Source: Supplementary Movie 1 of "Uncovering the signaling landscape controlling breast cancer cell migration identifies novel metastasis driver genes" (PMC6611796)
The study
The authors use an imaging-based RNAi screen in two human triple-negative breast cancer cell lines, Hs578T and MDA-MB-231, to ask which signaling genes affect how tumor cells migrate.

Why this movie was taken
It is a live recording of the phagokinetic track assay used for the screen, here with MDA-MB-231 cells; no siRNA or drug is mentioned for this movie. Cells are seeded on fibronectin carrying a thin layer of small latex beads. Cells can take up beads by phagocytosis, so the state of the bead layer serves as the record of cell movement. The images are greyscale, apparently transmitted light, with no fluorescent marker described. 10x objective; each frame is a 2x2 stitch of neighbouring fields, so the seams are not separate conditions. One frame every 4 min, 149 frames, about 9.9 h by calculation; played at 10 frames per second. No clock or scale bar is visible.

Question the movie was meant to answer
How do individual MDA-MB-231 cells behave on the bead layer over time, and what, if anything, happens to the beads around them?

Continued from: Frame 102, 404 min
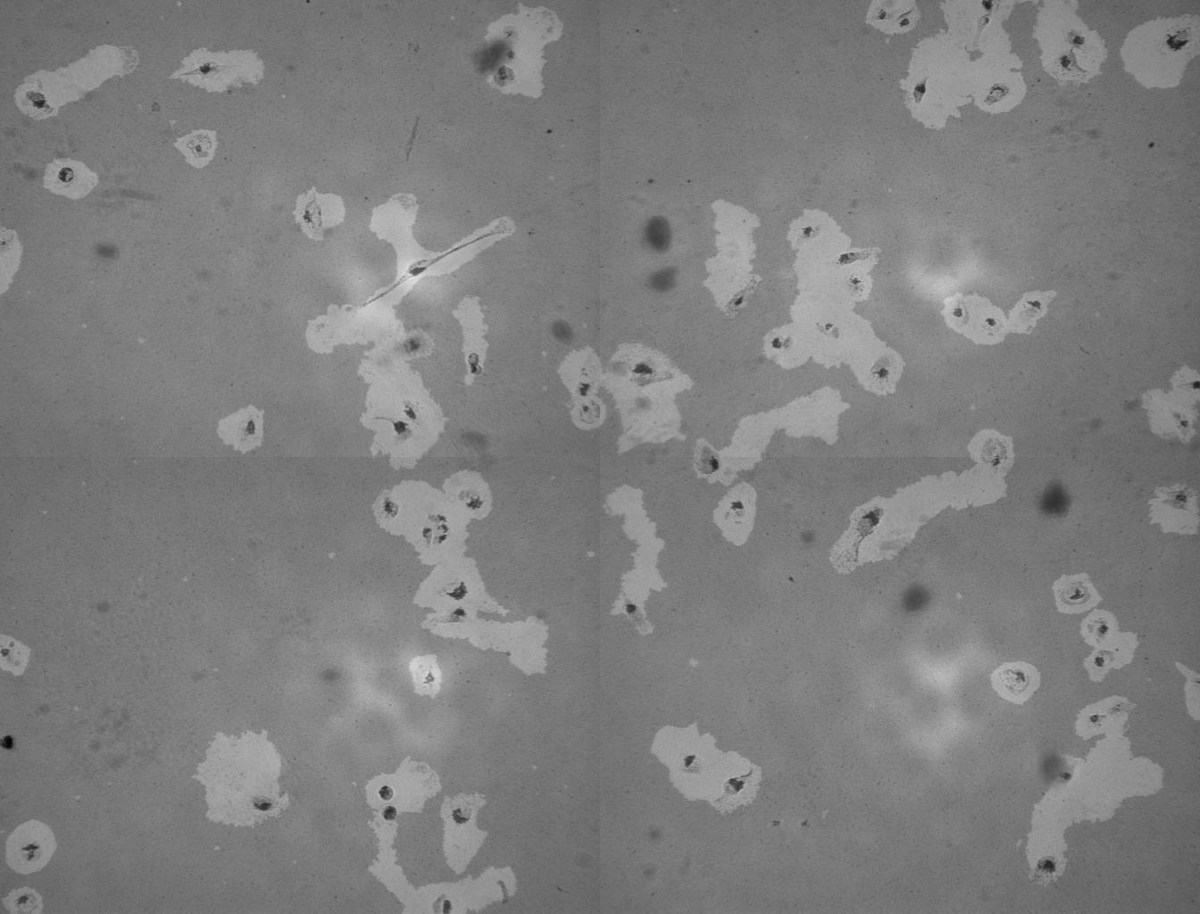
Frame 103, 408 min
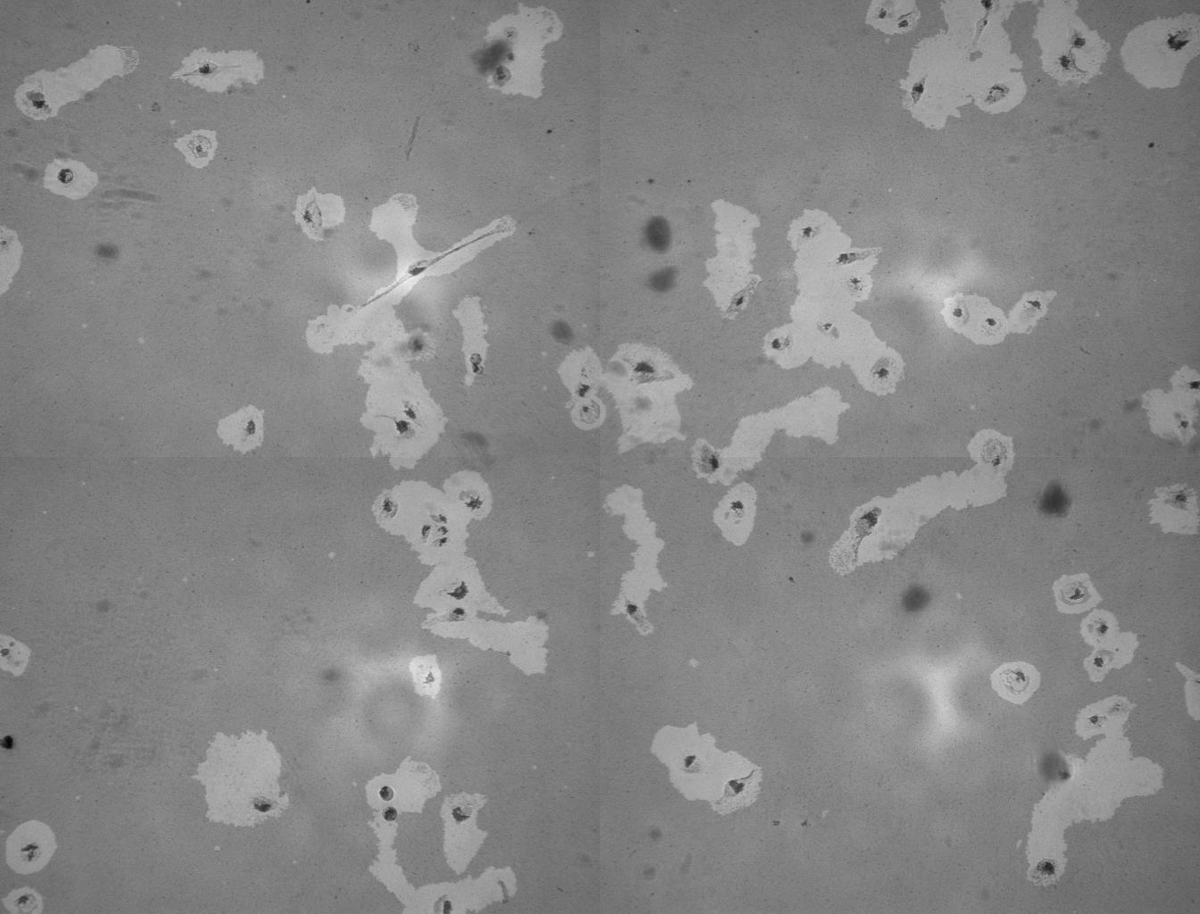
The crawling cells hold their polarity and shape over these four minutes, with no turn or retraction that stands out from frame-to-frame variation. The beady-fronted cell below the central seam keeps its grainy front ahead of its dark body, and the narrow-fronted cell at the seam stays angled upward; any advance by either is a sliver at most. This fits slow crawling, in which adhesions and actomyosin tension are probably near balance between visible steps, though a single interval cannot distinguish a pause from slow progress.

The two daughters in the narrow clearing above the seam still touch, one rounder and paler, the other holding most of the dark material, as expected a few minutes after cleavage. The upper-left sphere and the two spheres at the lower edge stay single, and the two-pronged cell remains stretched. Cleared borders keep their outlines, and vacated tracks do not refill with beads. The bright hazes that shift across the lawn are out-of-focus optical effects rather than new clearing, since no bead edge moves with them.

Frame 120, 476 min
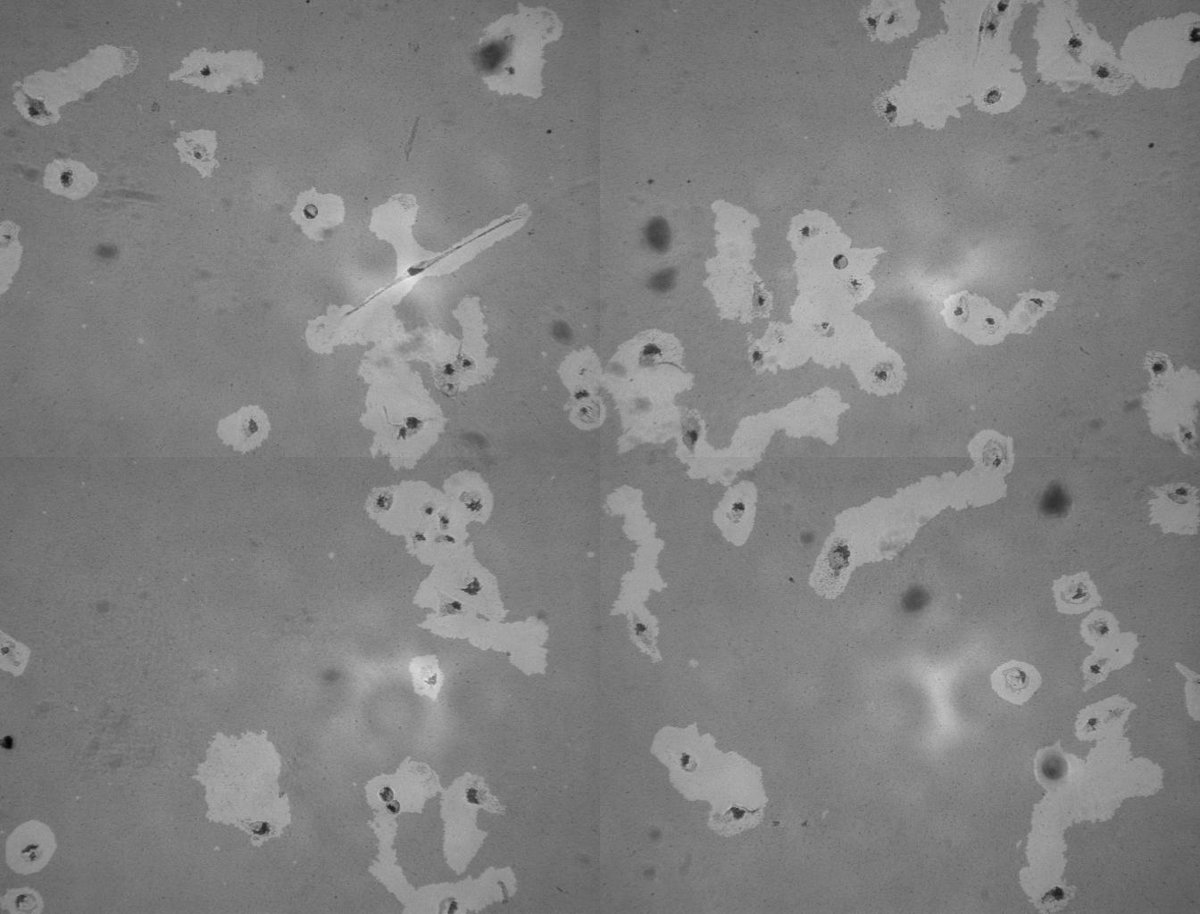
Crawling cells are now joining their clearings into shared ones, so the bead record is losing its one-cell-per-track meaning. The narrow-fronted cell at the central seam completes its upward turn and by 476 min has cut into the crescent-fronted cell's clearing. In the narrow clearing left of the midline the two daughters separate by 428 min and widen it, and by about 450 min the crawler from beneath the two-pronged cell breaks in from the side. Three bodies now share that space: two by division, one by migration.

The beady-fronted cell keeps advancing down and left, and cells at the top right and right margin push fresh lobes into the lawn. Sustained protrusion therefore persists after almost eight hours.

In the large cluster right of the midline, an elongated cell pulls in its pointed process and is a compact, dark-rimmed sphere by about 452 min, with no division yet; reduced adhesion is an alternative to mitosis. The isolated upper-left sphere, round since 404 min, becomes slightly elongated at 476 min, which may be the start of cleavage. The two spheres at the lower edge remain round and single, now touching. Their clearings remain, again separating record from cell shape.

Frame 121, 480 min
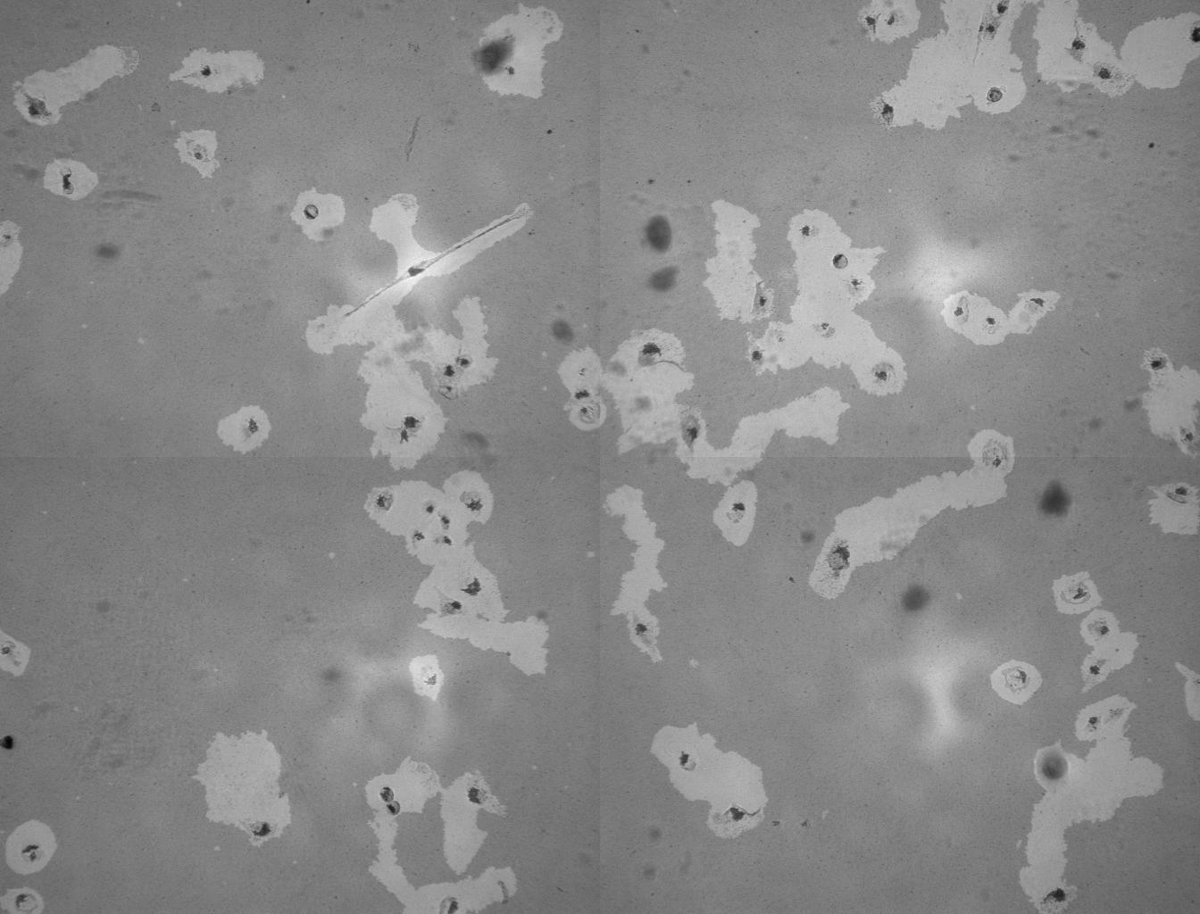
The isolated upper-left sphere cleaves in these four minutes, after about 72 minutes of rounding. At 476 min it was only slightly elongated; now it is a dumbbell with two rounded, pale ends and a dark band of grains along the axis between them. This fits cytokinesis, with actomyosin at the equator pinching the cell as its poles move apart. The broad, bead-free disc around it does not change.

In the large cluster right of the midline, the rounded cell is still a single smooth, dark-rimmed sphere, with no furrow or second body. It has been round for about 28 minutes, well within the time other cells here spent rounded before dividing, so mitosis remains plausible, but a cell that has simply lost adhesion would look the same.

The narrow-fronted cell at the central seam edges upward along the crescent-fronted cell's clearing by a sliver at most, which fits slow crawling. The cell beside the tall, narrow clearing shows a thin strand along its inner edge, perhaps a folded or retracting margin, but its body stays put. Cleared borders neither refill nor visibly lengthen, so the bead record adds almost nothing here.

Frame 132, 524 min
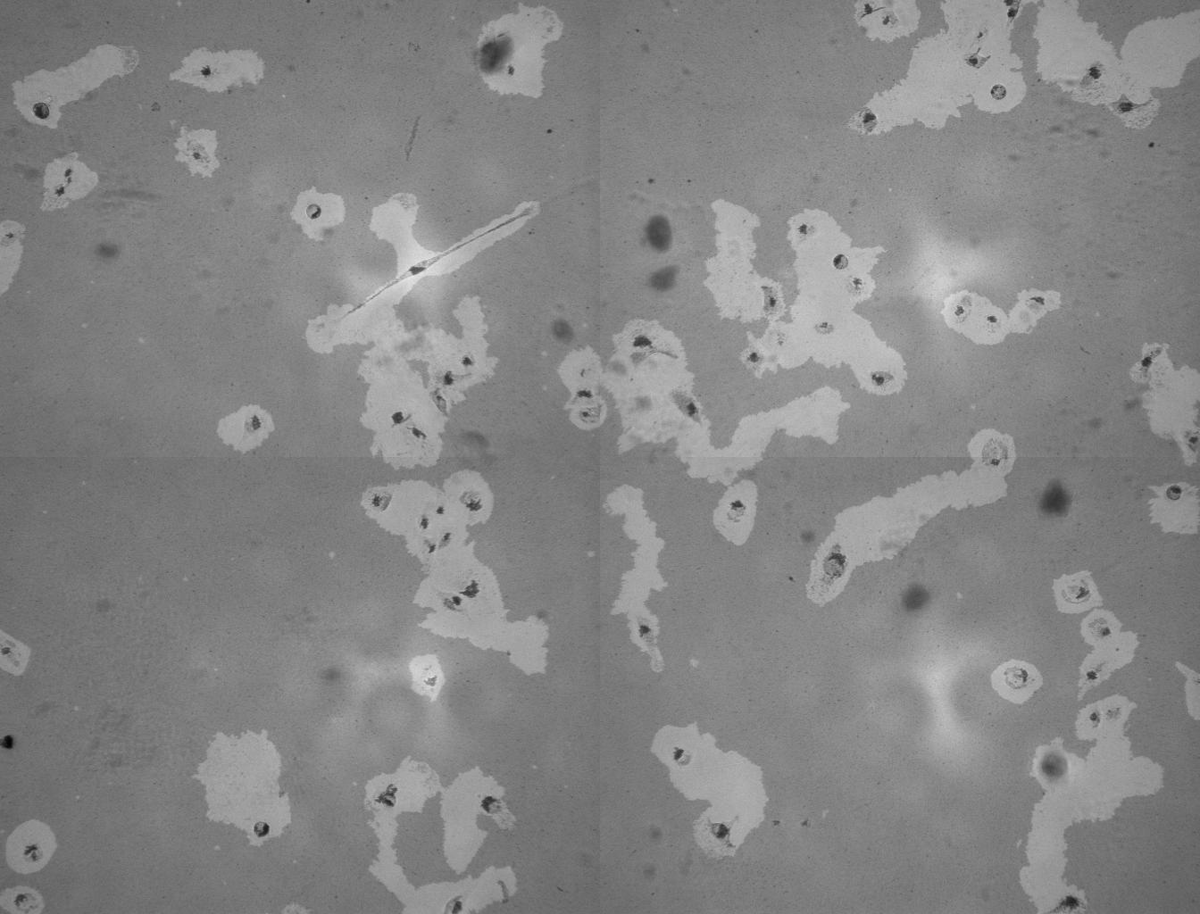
Crawling cells keep adding to the bead record by protruding and steering into lawn, but more cells now round up. The lower cell of the pair right of the midline in the lower half stops following its margin, turns down and left, and opens a new lobe with its dark body behind. Two top-right cells extend lobes in opposite directions, while the beady-fronted cell gains only a little ground. Probably actin protrusion, traction and rear contraction stay coordinated in each, at different rates. The narrow-fronted cell moves up the side of an existing clearing, so much of that movement goes unrecorded.

The upper-left daughters move to opposite ends of their mother's disc, and by about 500 min the lower one spreads a grainy lobe into the lawn. At the lower edge, the resident sphere breaks into two lobes at about 500–508 min, probably a division after some 110 minutes round, while the crawler against it stays spherical.

New single spheres appear within minutes of each other: a top-right cell, the right-margin cell below the seam and the cell in the large lower-left clearing, all by about 492 min, then the upper-left crawler by 524 min. The cluster sphere is still single after about 72 minutes. Delayed mitosis fits, because other cells here divided after such delays; reduced adhesion remains possible. The two-pronged cell lengthens its upper tip again without moving its body.

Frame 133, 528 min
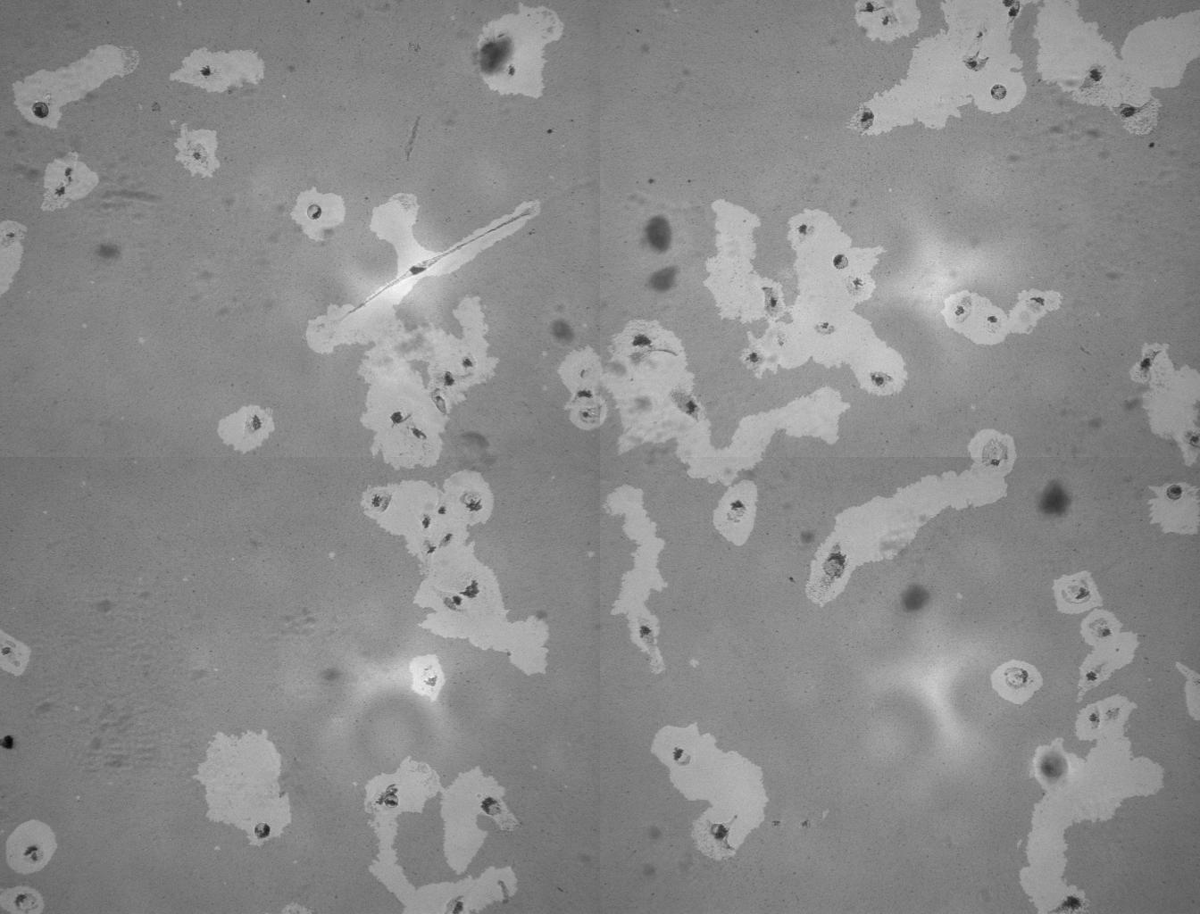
The cells largely hold their positions and shapes over these four minutes, and polarised cells make at most a sliver of progress. The lower cell of the pair right of the midline keeps its new downward course, its beady front perhaps slightly further into the lawn with the dark body close behind, and a top-right cell's grainy lobe may also have edged outward. Their fronts are probably still protruding at the slow pace seen before, but one interval cannot separate slow crawling from a pause.

In the crowded shared clearings left of the midline, the dark bodies keep nearly the same spacing, so being on bare fibronectin does not by itself make cells disperse quickly. The compact cell in the large cluster is still single after about 76 minutes, and the more recent spheres at the top right, right margin, lower left and upper left also show no furrow; delayed mitosis remains a good possibility, since other cells here divided after equally long rounding. The two-pronged cell remains stretched. Shifting shading and ripples across the lawn are optical, since no clearing's border moves with them, and vacated tracks stay bead-free.

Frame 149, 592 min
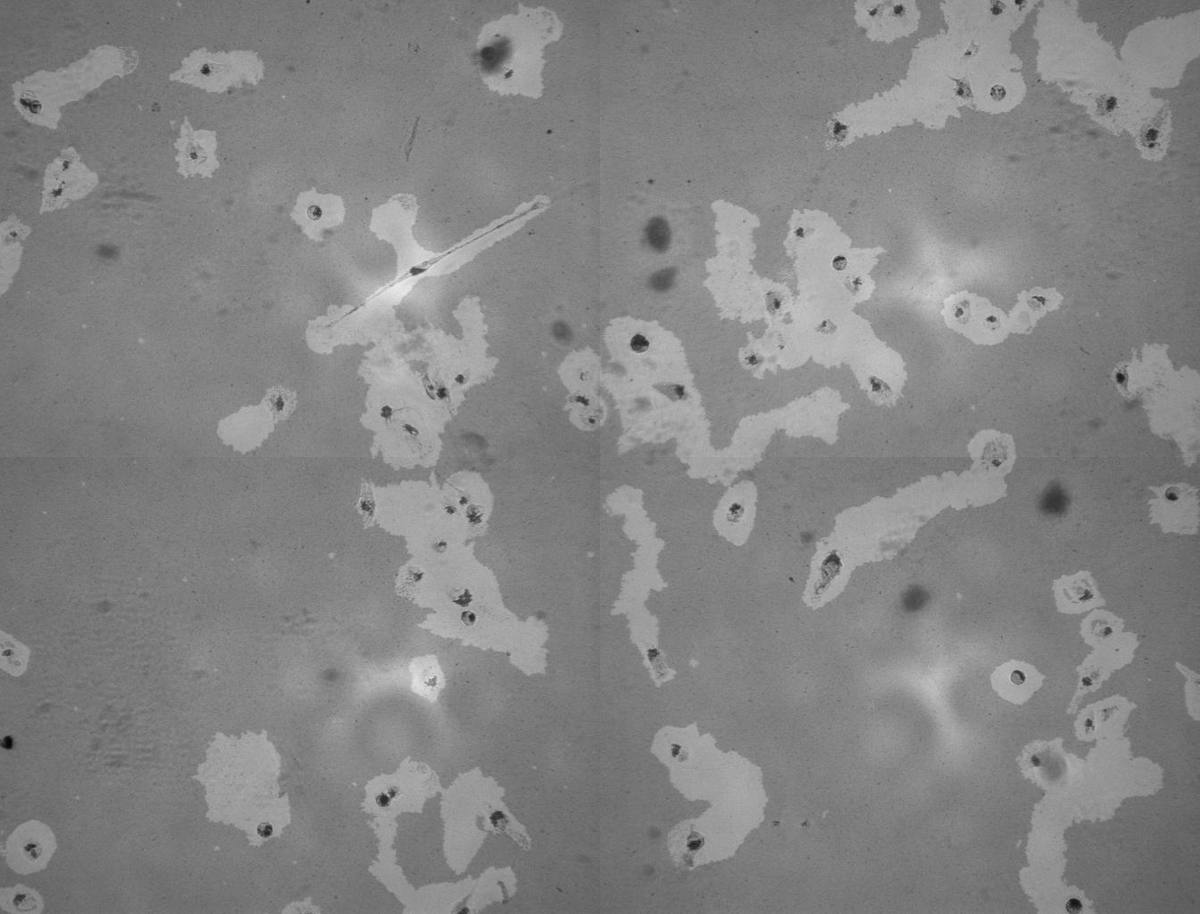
Motility is still switching between states at the end: one slow cell starts crawling, while many others round up and stop. The isolated round cell just above the central seam on the left pushes out a lobe from about 540 min and leaves its disc up and to the right, with an empty, bead-free clearing behind it by 580 min. A stable front probably formed at last, letting rear contraction follow.

Top-right cells, the right-margin cell above the seam and the turning cell in the lower half extend their clearings further, while the beady-fronted cell gains little.

The spheres already present in the cluster, at the top right, at the right margin below the seam and in the lower-left clearing stay single, the cluster one for about 140 minutes. The leading trio crawler at the lower edge, an isolated lower-right cell, the crawler left of the midline and the crescent-fronted cell also become spheres between about 556 and 592 min. Mitotic delay or arrest and poor adhesion both fit. The upper-left crawler stops being round at about 568 min and becomes irregular and two-lobed; attempted division and failed respreading cannot be separated here.

New clearing slows as cells round. Vacated tracks persist, so the final pattern records cumulative bead removal, not each cell's current state or its travel over bare substrate.

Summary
MDA-MB-231 cells crawl singly on fibronectin and strip beads as they go, probably by combining actin protrusion, integrin traction and actomyosin rear contraction with bead capture. At 0 min they are mostly round, on a nearly intact lawn. By 28 min they are angular and a few sit beside small bead-free patches; by 56 min several grainy, probably bead-laden bodies do. By 208 min several crawl directionally, leaving the oldest part of their clearings empty. Tail retraction around 236–252 min and stepwise advance to 288 min fit a repeated protrude-and-pull cycle, and from 364 min tracks lengthen, bend and fuse. Proliferation runs alongside: at least eight cells round up and divide, first at about 64, 112, 136 and 196 min, then at about 352, 372, 392–400 and 480 min, and daughters resume protrusion within tens of minutes. Some long-stationary cells start crawling by about 312, 404 and 540 min. From about 450 min others become spheres and stay single to the end. Cells and clearings together cover about 4% of the field at 32 min and 21% at 592 min, growing nearly steadily until about 480 min and more slowly afterwards. Vacated clearings do not visibly refill.

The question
The movie answers this clearly for bead removal and partly for individual behaviour. Cells clear beads around themselves first, then some extend that clearing into a track: compare 0, 132, 268 and 408 min. Behaviour varies widely: by 592 min the beady-fronted cell below the central seam has left a long track, the two-pronged cell has stretched with little net travel, and several isolated cells remain near their starting places. Beads appear to collect on or in cells, but engulfment cannot be distinguished from surface attachment. Fused clearings, repeated division, rounding and travel over bare fibronectin mean that cleared area is not a per-cell measure of migration. There is no perturbation here, so gene effects are not addressed.

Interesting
Rounding before division lengthens during the recording: about 30–40 minutes in the first four divisions, about 45–90 minutes in those from 352 min on, and over 100 minutes without division in several late spheres. The trend is clear but rests on few cells; its cause is a guess. Bead load is one candidate, since cells darken with time; light is another, as strong fluorescence excitation prolongs mitosis in other human cells [PMC10620154], though the images here look like transmitted light. Labelled histones, with bead-free and reduced-illumination controls, would separate them.

Several divisions leave one dark daughter and one pale one, so the probable bead load is shared unequally. Fluorescent beads would show whether the heavier daughter crawls or divides less.

The two-pronged cell lengthens between opposed tips from about 224 to 592 min. Balanced adhesions or weak rear contraction could trap it; its immobility is clear, the mechanism a guess. Cutting one prong by laser, with paxillin and myosin II imaged, should show whether the body recoils and the cell polarises.

Some stationary cells begin crawling hours later, so the slow state is reversible in at least those cells. Stochastic polarisation, cell-cycle stage or neighbour signals could be the trigger. Rac or PI3K activity biosensors with a FUCCI reporter, in sparse and dense cultures, could separate them.

